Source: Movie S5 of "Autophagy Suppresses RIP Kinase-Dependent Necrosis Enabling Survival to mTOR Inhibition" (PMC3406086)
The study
The authors treat human renal cell carcinoma lines with the mTOR inhibitor CCI-779 (temsirolimus), with chloroquine (CQ, which blocks lysosomal degradation and so autophagy), or with both, and test what happens to the cells.

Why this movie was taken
It is one of 16 movies of two lines, RCC4 and A498, each with or without re-expressed VHL (a tumour suppressor mutated in these lines), in four conditions: normal growth, CQ, CCI-779, or both. This one is RCC4 without VHL under normal growth conditions, with no drug: the untreated condition of its set. One field of cells in a culture dish, on an Olympus IX71 inverted microscope in an environmental chamber. The image is greyscale and appears to be phase contrast; no fluorescent marker is mentioned. One image every 10 min for 30 h. No scale is given. The text at the top appears to be stage coordinates, not a clock.

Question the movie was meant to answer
How do RCC4 cells without VHL look and behave over 30 h with no drug, for comparison with the drug-treated movies?

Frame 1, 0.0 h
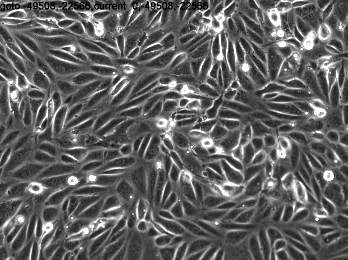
RCC4 cells are a human kidney cancer line that lacks working VHL, the protein that tags hypoxia-inducible factors (HIFs) for destruction. From other work, HIF therefore stays active even in normal oxygen, driving glycolytic and angiogenic genes. mTOR balances growth against autophagy: when active, it promotes protein synthesis and restrains the delivery of cell contents to lysosomes. CCI-779 inhibits mTOR and chloroquine blocks lysosomal breakdown. These cells receive neither, so they set the baseline for shape, movement, division and spontaneous death.

At the start the population is dense and well attached, forming a nearly continuous layer. Most cells are flat and spindle-shaped, lying parallel in patches whose direction shifts across the field, as crowded elongated cells commonly do when they align with neighbours. Shorter, polygonal cells sit between some of these patches. The elongated form suggests a partly mesenchymal character, which loss of VHL may favour, though this frame cannot test that.

A minority of cells are rounded and highly refractile, singly or in small clusters. Some may be rounding up for mitosis, others dying or lying loosely on the layer; only their fate in later frames, division and re-spreading or shrinkage and fragmentation, can separate these. Autophagy itself is not visible without a marker.

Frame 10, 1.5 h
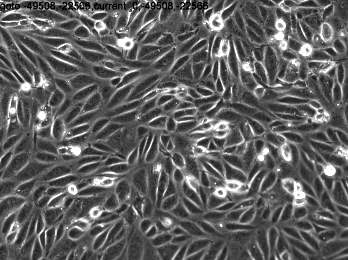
RCC4 cells are actively cycling: much of the rounding now looks like mitosis, not death. At lower left, a smooth refractile sphere at 0.3 h is two-lobed by 0.7 h and flat by 1.0 h, as expected of cytokinesis followed by re-spreading. Actomyosin tension and loosened adhesions probably drive such rounding, making room for the spindle under crowding. Right of centre, one of two adjoining rounded cells turns bubbly at 1.0–1.2 h and flattens by 1.3 h, so a cell here can bleb and still rejoin the layer, probably through uneven cortical tension at mitotic exit.

Beside it the outcome is less certain. A flat cell pulls up into a sphere by 1.0 h, and by 1.5 h a tight pair of bodies sits in its place, each only about two-thirds as wide. That is less volume than two full daughters should hold, so a fragmenting cell is as possible as cytokinesis. A few bright cells, including one near the right edge, stay rounded throughout, so arrest, death or loose attachment remain possible for them. Around them the spindle cells shift and exchange neighbours while the layer stays nearly continuous, so without drug confluence has halted neither movement nor, apparently, division.

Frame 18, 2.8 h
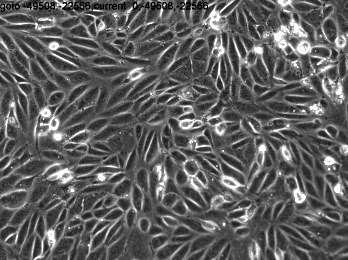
Some untreated RCC4 cells now bleb while others keep cycling, and spontaneous death is one possible cause. Near the right edge, a spindle cell that was still flat at 2.3 h becomes refractile and ragged by 2.7 h and is covered in bright granules by 2.8 h. No smooth sphere comes first, which favours apoptosis, in which contracting actomyosin would push membrane outward as the cytoskeleton is cut. Brief blebbing at mitotic exit could look the same over so short a time, however, and no death marker separates them. Below it, a lobed cell, already lumpy when the interval began, compacts into a granular mass, then becomes irregular; staying ragged for over an hour makes death likelier there. The smooth sphere lower down near the same edge also turns lumpy by 2.7 h, through death or possibly a late division.

Elsewhere rounding still looks reversible. At upper left, a bright round cell flattens by 2.2 h, and small, closely packed cells then occupy the spot, probably its re-spread daughters; nearby, a spindle cell newly rounds up. Any loss is thus scattered, and neighbours keep the layer nearly continuous.

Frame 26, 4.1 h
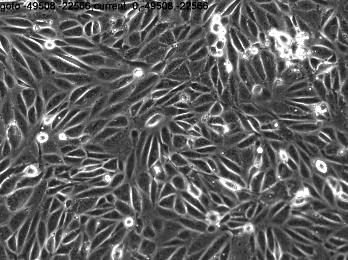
Untreated RCC4 cells keep dividing within the crowded layer, with several rounding episodes completing in about half an hour to an hour. Left of the top-centre cluster, a flat spindle cell becomes refractile by 3.3 h, two-lobed by 3.6 h and flat again by 4.0 h. Beside it, the cell that began rounding earlier is a sphere from 3.3 to 3.6 h, then elongates, probably as daughters separate. Low in the field, another sphere seen at 3.0–3.3 h re-spreads by 3.6 h, while a cell further left rounds and remains spherical at 4.1 h.

The blebbing cells take several courses. Near the right edge, the ragged cell's bright body shrinks after 3.0 h, and by 3.3 h slender cells with beaded edges fill the site. It may have re-spread after blebbing, as the short course allows, or detached and been replaced, so death is unproven. The granular mass below it persists without re-spreading, which suits death better. Lower down, the lumpy cell is a smooth, compact refractile body again from 3.5 h, so blebbing did not destroy it and its fate remains unresolved. Near the top right, the rounded cells form a denser, brighter cluster, perhaps by gathering loosely attached or dying cells.

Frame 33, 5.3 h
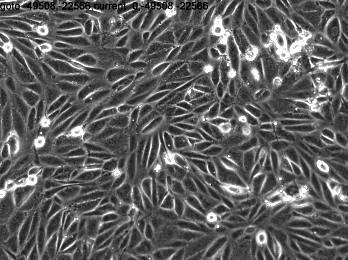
RCC4 cells without drug keep completing mitosis despite crowding. The low-field sphere still round at 4.1 h becomes two-lobed by 4.5 h and largely flattens by 5.3 h, the clearest division of this interval, probably as the actomyosin ring closes and the daughters rebuild adhesions. Further right, a spindle cell rounds up between 5.0 and 5.3 h, so new entries continue. Below the top-right cluster, a low-contrast, ring-shaped body gains an internal line by 4.5 h and is a two-part oval by 5.3 h. It never becomes strongly refractile, unlike the mitotic cells here, so a small cell or vacuole at the edge of a larger neighbour is as likely as cytokinesis.

Death probably continues alongside. By the granular mass near the right edge, a second bubbly body appears at 5.0 h and breaks into an irregular patch, suggesting a neighbour blebbing or shed fragments spreading. Left of it, a cell flat at 4.6 h splits into unequal bodies by 5.1 h, either death or abnormal division. The compact oval near the right edge is unchanged, making a late division less likely than arrest, death or loose attachment.

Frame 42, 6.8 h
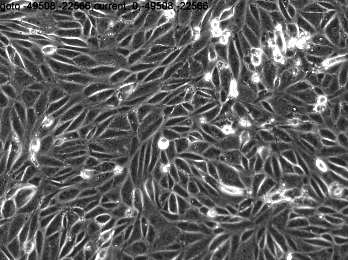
RCC4 cells are still passing through mitosis without drug. Right of centre, a spindle cell flat at 5.6 h is a smooth sphere at 5.8–6.0 h, bubbly and two-lobed at 6.1 h and flat by 6.3 h; so fast a round-up and return fits mitosis with brief blebbing at exit. The low-field spindle cell that had rounded at 5.3 h is two-lobed by 5.6 h and flat by 6.3 h, as expected if cytokinesis ends rounding and the daughters rebuild adhesions. At upper left, a sphere becomes irregular by 5.8 h and flattens over the next half hour.

The unequal bodies that split from one cell at 5.1 h part ways. Both are round at 5.6–6.0 h; then the lower spreads into a teardrop by 6.6 h, while the upper turns lumpy and stays raised. An abnormal division with one surviving daughter therefore gains weight over simple fragmentation.

Near the centre, irregular bright bodies give way by 6.3 h to one smooth sphere, perhaps a mitotic cell or a detaching one. The granular mass toward the right edge narrows but keeps a bright-rimmed oval at one end, so it may be dispersing debris or an intact cell contracting. The compact oval above it still neither divides nor re-spreads, favouring arrest, death or loose attachment.

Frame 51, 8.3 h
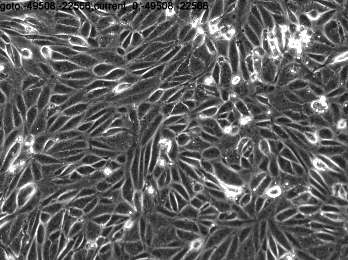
Untreated RCC4 cells show clearer signs of spontaneous loss over this interval, while the layer stays closed. The paired bodies near the right edge, which formed within the long-standing granular mass there and could have passed for daughters at 6.8 h, become a bubbly, swollen mass by 7.6 h and do not re-spread, favouring blebbing death. Near the top-right cluster, a bright elongated cell withdraws its tail and shrinks to a small oval by 8.3 h, probably condensing or detaching. The central sphere stays round to 8.0 h, longer than the quick mitoses seen so far, then turns irregular, so arrest or death now seems likelier than normal division.

Cycling probably continues: a low-field rounded cell flattens by 7.3 h, and right of centre a raised cell gives way by 7.6 h to slender side-by-side cells, plausibly daughters. At upper left another cell has rounded by 8.3 h.

Toward the lower right, the narrowing granular mass leaves a smooth refractile oval from 7.5 h, so an intact cell has probably rounded there.

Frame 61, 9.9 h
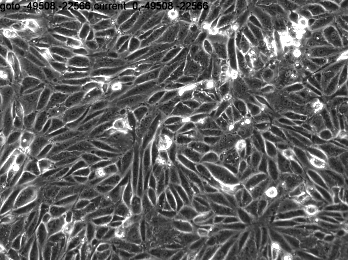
Untreated RCC4 cells are still cycling 10 h in. At upper left, a flat cell rounds by 8.8 h, becomes a tight pair of refractile bodies by 9.1 h and has largely flattened by 9.6 h, most likely cytokinesis followed by re-adhesion of the daughters. Beside the central mass, a smooth oval cell gives way by 9.1 h to two narrow, side-by-side cells, also plausible daughters. Right of centre, another cell is newly rounded at 9.9 h.

Other rounding has an uncertain outcome. Left of centre, a spindle cell rounds at 8.8–9.1 h, is two-lobed at 9.3 h and lies flat as bright-edged processes by 9.5 h, a course that fits division. By 9.9 h, however, a triangular cell at the same place is rising again, either a daughter or a neighbour, so abnormal division and blebbing remain possible. Above centre, an elongated refractile cell appears by 9.1 h and stays raised, perhaps partly detached.

The central mass still does not re-spread, strengthening arrest or death. The bubbly mass near the right edge shrinks to a compact remnant, as expected if a dying cell condenses or sheds fragments.

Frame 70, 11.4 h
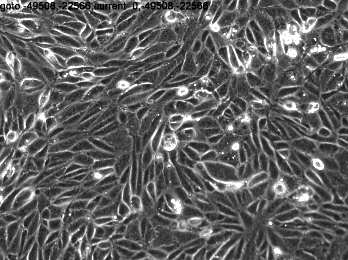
RCC4 cells without drug are still completing divisions, while several raised cells move toward loss. Among the left-hand spindle cells, one rounds by 10.6 h, stays spherical to 10.9 h and elongates into an irregular pair by 11.3 h, probably daughters separating. The ragged body left of centre collapses after 10.3 h and leaves a small attached cell by 10.9 h. That weakens the blebbing-death reading, although two daughters are not clear.

Other cells condense without re-spreading. Above centre, the elongated refractile cell retracts into a compact body, and right of centre a rounded cell shrinks to a small bright remnant. Farther right, a granular patch contracts into a lumpy mass; apoptosis is plausible for all three. The central mass instead becomes a large, smooth-edged sphere packed with granules, perhaps a dying cell swelling as its membrane fails, or a living cell containing engulfed debris. Neighbours still keep the layer nearly closed.

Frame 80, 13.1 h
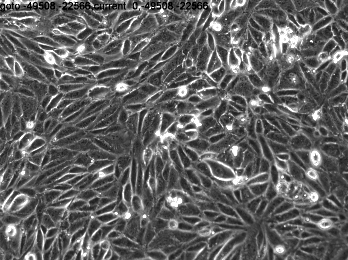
Untreated RCC4 cells still complete mitosis, and blebbing alone does not mark death here. Beside the top-right cluster, a cell rounds by 11.8 h, turns bubbly at 11.9 h, then flattens by 12.6 h and gives way to narrow side-by-side cells. Cortical blebbing at mitotic exit, when actomyosin tension is uneven, could explain this. Right of centre, a cell stays spherical from 11.8 to 12.3 h, elongates by 12.6 h and is nearly flat by 13.1 h, probably after division. Its left neighbour instead rises from the layer and shrinks to a bright remnant, plausibly dying.

The central granule-filled sphere collapses between 11.9 and 12.3 h into a ragged patch, through membrane failure or strong contraction; membrane integrity is not measured. Toward the right edge, the rounded cell beside the contracted granular mass loses its even rim by 12.3 h and opens into a broad, vesicle-filled body, while the granular mass condenses into a small sphere at its edge. The swelling cell is therefore probably the former neighbour, perhaps vacuolating as it dies or engulfing its condensed companion.

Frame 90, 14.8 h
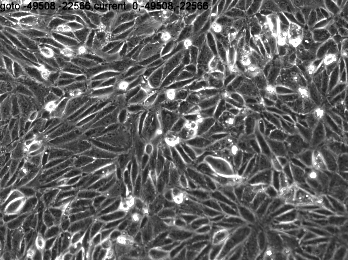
Untreated RCC4 cells still divide, but several raised cells now fail to re-spread. Low and toward the right, a rounded cell forms two bodies by 13.4 h and flattens by 13.9 h, probably cytokinesis followed by daughter re-adhesion. By contrast, the rounded cell above centre stays refractile throughout and drifts slightly, suggesting mitotic delay, loose attachment or death.

Near the right edge, a smooth oval cell loses its refractile halo from 13.6 h and becomes a granular, vesicle-filled body, perhaps because its membrane fails, although vacuolated re-spreading is possible. The broad vesicle-filled mass below it lowers but stays as a granular patch to 14.8 h, so it has been neither cleared nor rebuilt into the layer. Left of centre, spindle cells lift by 13.9 h and contract into a ragged cluster, plausibly dying or detaching.

The central patch again contains a large granular sphere from 13.9 to 14.4 h, which then condenses. Its earlier collapse therefore looks more like contraction than final lysis, unless a neighbouring cell formed this sphere.

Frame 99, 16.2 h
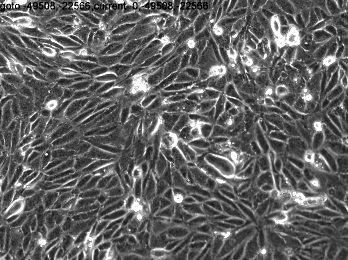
Untreated RCC4 cells are still entering and probably completing mitosis at 16 h. Low in the field, toward the right, a raised cell is fully rounded by 15.2–15.7 h, two-lobed by 15.9 h and lowering into the layer by 16.2 h, most likely in cytokinesis. Near the left edge, a cell rounds, turns bubbly at 15.6 h and soon flattens, again consistent with brief blebbing at mitotic exit. Near the upper centre, a bubbly, irregular cell gathers into a smoother oval by 15.9 h and is two-lobed by 16.2 h, either a slow division or blebbing; farther right, another newly rounds up after 15.9 h.

Left of the upper centre, two refractile cells draw together and form a ragged, granular mass, probably dying cells adhering to each other. The nearby delayed sphere dims at 15.4 h and dwindles to small remnants by 15.6 h without visible daughters, which favours loss over late mitosis. Above the large, smooth-edged cell right of centre, a vesicle-filled body appears at 15.6 h and subsides into a granular patch, favouring death. The central mass repeatedly contracts and re-swells, which suggests membrane activity, so lysis remains unproven. The vesicle-filled mass toward the lower right rises again into an elongated granular body.

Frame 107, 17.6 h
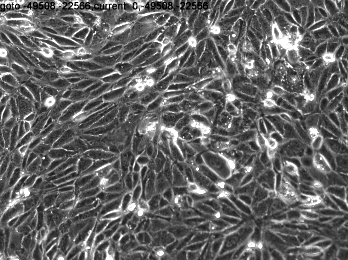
Untreated RCC4 cells still complete divisions quickly within the closed layer. Low centre, a cell rounds by 16.7 h, is two-lobed by 16.9 h and nearly flat by 17.4 h, most likely cytokinesis followed by daughter re-adhesion. The two-lobed cell near the upper centre first draws into one small bright sphere at 16.6–16.7 h, then lowers and broadens by 17.2 h. It has rejoined the layer, but without two clear daughters, so division is possible rather than shown. Between the spindle cells right of centre, another cell rises at 17.4–17.6 h; whether it divides or dies is not yet clear.

Beside the central mass, neighbouring cells round by 16.9 h but become an irregular bright cluster, so division, blebbing or both are possible. The ragged mass left of the upper centre separates into compact bodies by 17.4 h, favouring condensation of dying cells. In the top-right cluster, smooth outlines turn ragged from 16.7 h, through close contact or blebbing.

The large smooth-edged cell broadens as its refractile rim weakens, suggesting that it is viable and spreading.

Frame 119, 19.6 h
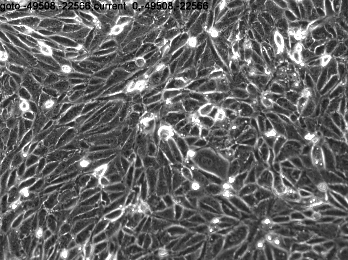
Untreated RCC4 cells still pass through mitosis at nearly 20 h. Just above centre, a cell is spherical at 17.9 h, irregular at 18.2 h and largely flat by 18.6 h. Low and toward the right, another rounds by 17.9–18.2 h, elongates by 18.6 h and has re-spread by 19.2 h; two daughters are not distinct, so division is probable in both. Left of centre, another cell rounds from 18.9 h.

Death probably continues alongside. The raised cell between the spindle cells right of centre becomes two round bodies by 18.2 h, but a compact, then ragged, body remains there, making clean division less likely. Low centre, two refractile bodies disintegrate into a granular patch by 19.6 h.

The large cell flattens further, its rim fading and nuclear region clear, supporting viability. The central mass loosens by 18.6 h, then re-forms a granular sphere, again arguing against simple lysis. The top-right cluster resolves into several smooth-edged cells, so its ragged outlines were temporary and most cells there have kept their shape.

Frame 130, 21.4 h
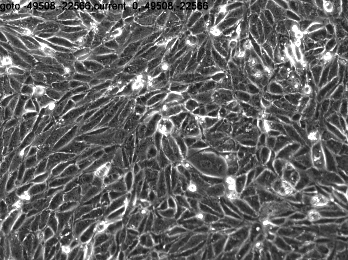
Untreated RCC4 cells still return from rounding to the layer at 21 h, which probably includes completed divisions. Right of the central mass, two adjoining rounded cells lower by 20.2 h and are small, polygonal cells packed among their neighbours by 20.6 h, fitting daughters rebuilding adhesions, although their furrow was not seen. Left of centre, a bright sphere loses its halo by 20.2 h and merges into the layer by 20.6 h. New rounding continues: a refractile cell appears at the top right by 21.0 h.

Death probably accompanies this turnover. Left of the upper centre, two smooth raised bodies break into a ragged cluster with scattered fragments between 20.2 and 20.6 h, favouring blebbing and fragmentation over clean cytokinesis. Toward the lower right, bubbly bodies enlarge and do not re-spread.

The large cell stays flat with a clear nuclear region, while the central mass remains a raised granular body. Neighbours keep the layer nearly closed, so loss has opened no lasting gap.

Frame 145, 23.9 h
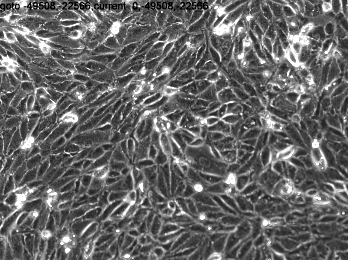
Untreated RCC4 cells still complete mitosis at nearly 24 h, in a layer that stays nearly closed. Left of centre, a cell rounds by 23.0 h, is a smooth sphere at 23.5 h and two-lobed by 23.9 h, most likely in cytokinesis. Just above the central mass, several cells rise at 21.9–22.2 h and flatten by 22.5 h; a refractile pair there at 23.0 h has largely re-spread by 23.5 h, plausibly daughters rebuilding adhesions.

Death probably continues at lower left, where a cell raised at 23.0 h becomes lumpy, then granular by 23.9 h without re-spreading. Another compact, lumpy body near the left edge also persists. The ragged cluster left of the upper centre thins into scattered small bodies, as expected if dying cells shed fragments.

The central mass loses its spherical form by 22.5 h and remains ragged, though its earlier re-swelling makes final lysis uncertain. The large cell loses more of its refractile rim and keeps its nuclear region, supporting continued spreading.

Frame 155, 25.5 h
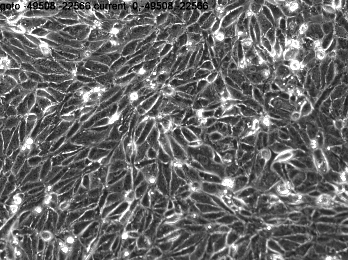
Untreated RCC4 cells still complete mitosis beyond 25 h. Right of the upper centre, a cell flat at 24.4 h is a refractile sphere by 24.7 h, two-lobed by 25.0 h and spreading out as a star-shaped patch by 25.5 h. Round-up takes under 20 minutes and re-adhesion is slower, fitting rapid cortical contraction, then cytokinesis and gradual rebuilding of adhesions. Left of centre, the two-lobed cell loses its refractility by 24.2 h, supporting mitotic exit; a neighbour rounds by 24.7 h and becomes spindle-shaped by 25.5 h, without clear daughters.

In the top-right cluster, a raised spindle cell retracts into an oval, then shrinks to a small sphere. Its slower course favours detachment or death, although delayed mitosis is possible. At lower left, the granular cell swells by 24.4 h, then gives way to compact bodies, strengthening the death reading. The ragged central mass shrinks to a small remnant as neighbours crowd in; it has recovered before, so this need not be lasting loss.

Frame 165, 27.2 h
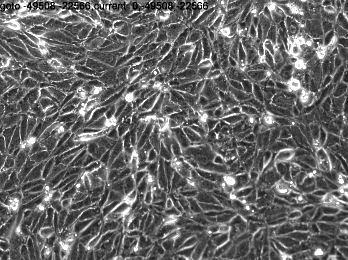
Untreated RCC4 cells still pass through mitosis beyond 27 h. Right of the upper centre, the star-shaped patch merges into the layer by 26.7 h, completing the slow re-adhesion expected of daughters. Toward the lower right, a cell is a smooth sphere at 26.7–26.9 h but loses its rounded form by 27.2 h, leaving a low, irregular body; mitotic exit is plausible, though the daughters are not distinct.

Below the top-right cluster, beside a broad, flat oval cell distinct from the large cell followed earlier, a thin-edged neighbour rounds by 26.4 h and turns bubbly by 26.7 h. It stays lumpy at 27.2 h, longer than the brief blebbing at earlier mitotic exits, so death is gaining weight. Just above it, another cell has been spherical since 26.7 h, with its outcome open. The flat oval cell keeps its outline and nuclear region beside them, so neither neighbour's change has visibly harmed it.

Near the centre, a rounded body reappears at about 26.0 h before becoming ragged again, either the old mass swelling once more or a neighbour rounding at its site.

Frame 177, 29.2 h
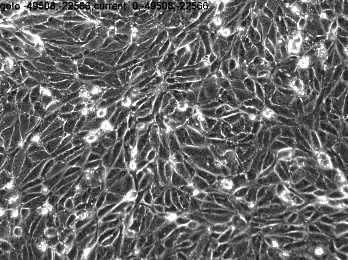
Untreated RCC4 cells are still rounding and returning to a nearly closed layer at 29 h, so crowding has not visibly stopped the cycle. Right of the upper centre, a cell rises by 28.2 h and is flat again by 29.2 h, plausibly mitotic exit, though no furrow is clear. At lower left, a rounded cell brightens by 27.8 h with a second bright body already below it. Both stay raised for over an hour before the upper one dims, a slower course than the quick divisions here, so delayed division, arrest and death all remain open.

Slower changes elsewhere point to loss. Left of centre, a long raised spindle cell becomes beaded and shortens over about two hours into a compact body, unlike quick mitotic rounding, so failing adhesion or death is likelier. Beside the flat oval cell below the top-right cluster, the sphere I left open becomes a ragged cluster with its lumpy neighbour by 27.8 h and does not re-spread, favouring death over clean division.

The central mass again forms open, vesicle-like rings before subsiding by 28.8 h as neighbours cover the site; given its earlier recoveries, this need not be final.

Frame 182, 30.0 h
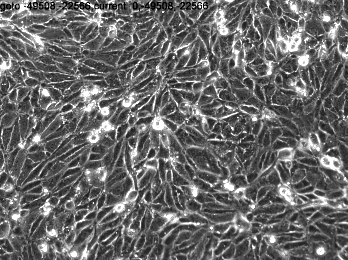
Untreated RCC4 cells are still entering and probably completing mitosis at 30 h. Near the right edge, a raised oval cell holds its shape until 29.7 h, lengthens by 29.8 h and is a pair of refractile bodies by 30.0 h, most likely in cytokinesis, though re-spreading is not yet seen. Low and left of centre, a cell rounds into a bright sphere within about 20 minutes, a speed that fits mitotic entry.

At the central site, ragged material draws together by 29.5 h into a compact sphere that persists from 29.7 h, with slender neighbours converging on it. Contraction may be pulling on attached neighbours; this is either the old mass contracting again or a neighbour rounding. The beaded spindle cell left of centre is now a compact, bright-rimmed sphere, joined to a second bright body by a thin beaded strand. It has not re-spread in over two hours, which favours detachment or death, but its intact rim leaves a slow mitosis possible.

Without drug, then, crowded cells keep dividing and moving for 30 h, while scattered spontaneous loss leaves the layer nearly closed.

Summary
RCC4 cells without VHL form a crowded, aligned layer in which division and scattered probable death run side by side while neighbours keep the sheet nearly closed. From other work, VHL loss keeps HIF active and can give kidney cancer cells an elongated, mesenchymal form [PMC4928183]; without drug, mTOR is not pharmacologically restrained. Neither pathway is measured here.

At 0 h the layer is already nearly continuous and mostly spindle-shaped. Dividing cells pull up into refractile spheres, become two-lobed and re-spread, often within about an hour. Clear examples fall at 4.1–5.3, 5.6–6.3, 16.7–17.4 and 24.4–25.5 h, and a refractile pair is still present at 30.0 h. Some cells bleb briefly as they flatten, so blebbing alone does not mark death.

Other cells condense, turn granular or fragment without re-spreading: a retracting cell above centre (9.1–11.4 h), paired bodies left of the upper centre that break up (20.2–20.6 h), and a beaded spindle cell that rounds slowly at 27–30 h. Neighbours move into vacated sites. Flat cell outlines become more numerous, by roughly 10–30% over 30 h depending on how finely they are resolved, so division probably outpaces loss, though cells were not tracked individually.

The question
The movie answers the question clearly for appearance and behaviour, but only partly for rates and mechanism. Untreated RCC4 cells stay attached, mostly elongated and locally aligned; they shift, exchange neighbours and keep entering mitosis for 30 h. The 0.0, 14.8 and 30.0 h frames show the persistent layer, and 24.4–25.5 h shows one of the clearest division sequences. Probable spontaneous loss is part of this baseline (9.1–11.4, 20.2–20.6 and 27–30 h), so rounded or granular cells in drug movies should be compared by number and fate. In the companion movie of this line with both drugs, the same outline count ends between 4% higher and 28% lower, rather than rising throughout as here; in the untreated line with VHL it also rises. Contrast and starting density differ between movies, so this is a direction, not a rate. One crowded field cannot give a reliable death rate, and autophagy is invisible.

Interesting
1. The smooth-edged cell right of centre (14.8 h) spreads into an unusually large, flat cell with a clear nuclear region (21.4 h). It could be polyploid or senescent. Its spreading is well supported, its cause a guess. DNA content, lamin staining and senescence markers, with longer tracking, would test this.

2. The central granular mass repeatedly contracts, swells into vesicle-like forms and reappears (11–30 h). It could be a dying cell with lasting membrane activity, debris being engulfed, or successive cells at one site. I am confident of the changes but not of their identity. Sparse membrane labelling with propidium iodide and a caspase reporter would separate these.

3. Slender cells radiate from a point at lower right from about 6 to 18 h (14.8 h shows it well), and around the central sphere at 30.0 h. In other epithelia, half-integer alignment defects correlate with extrusion and local compression [PMC10112887]. The lower-right rosette is a full aster rather than a half defect, and no bright, rounded cell was seen at its centre in the frames sampled over those hours, so a link to death is not supported there. Mapping orientation against death sites, and relaxing contractility with a myosin inhibitor, would test it.

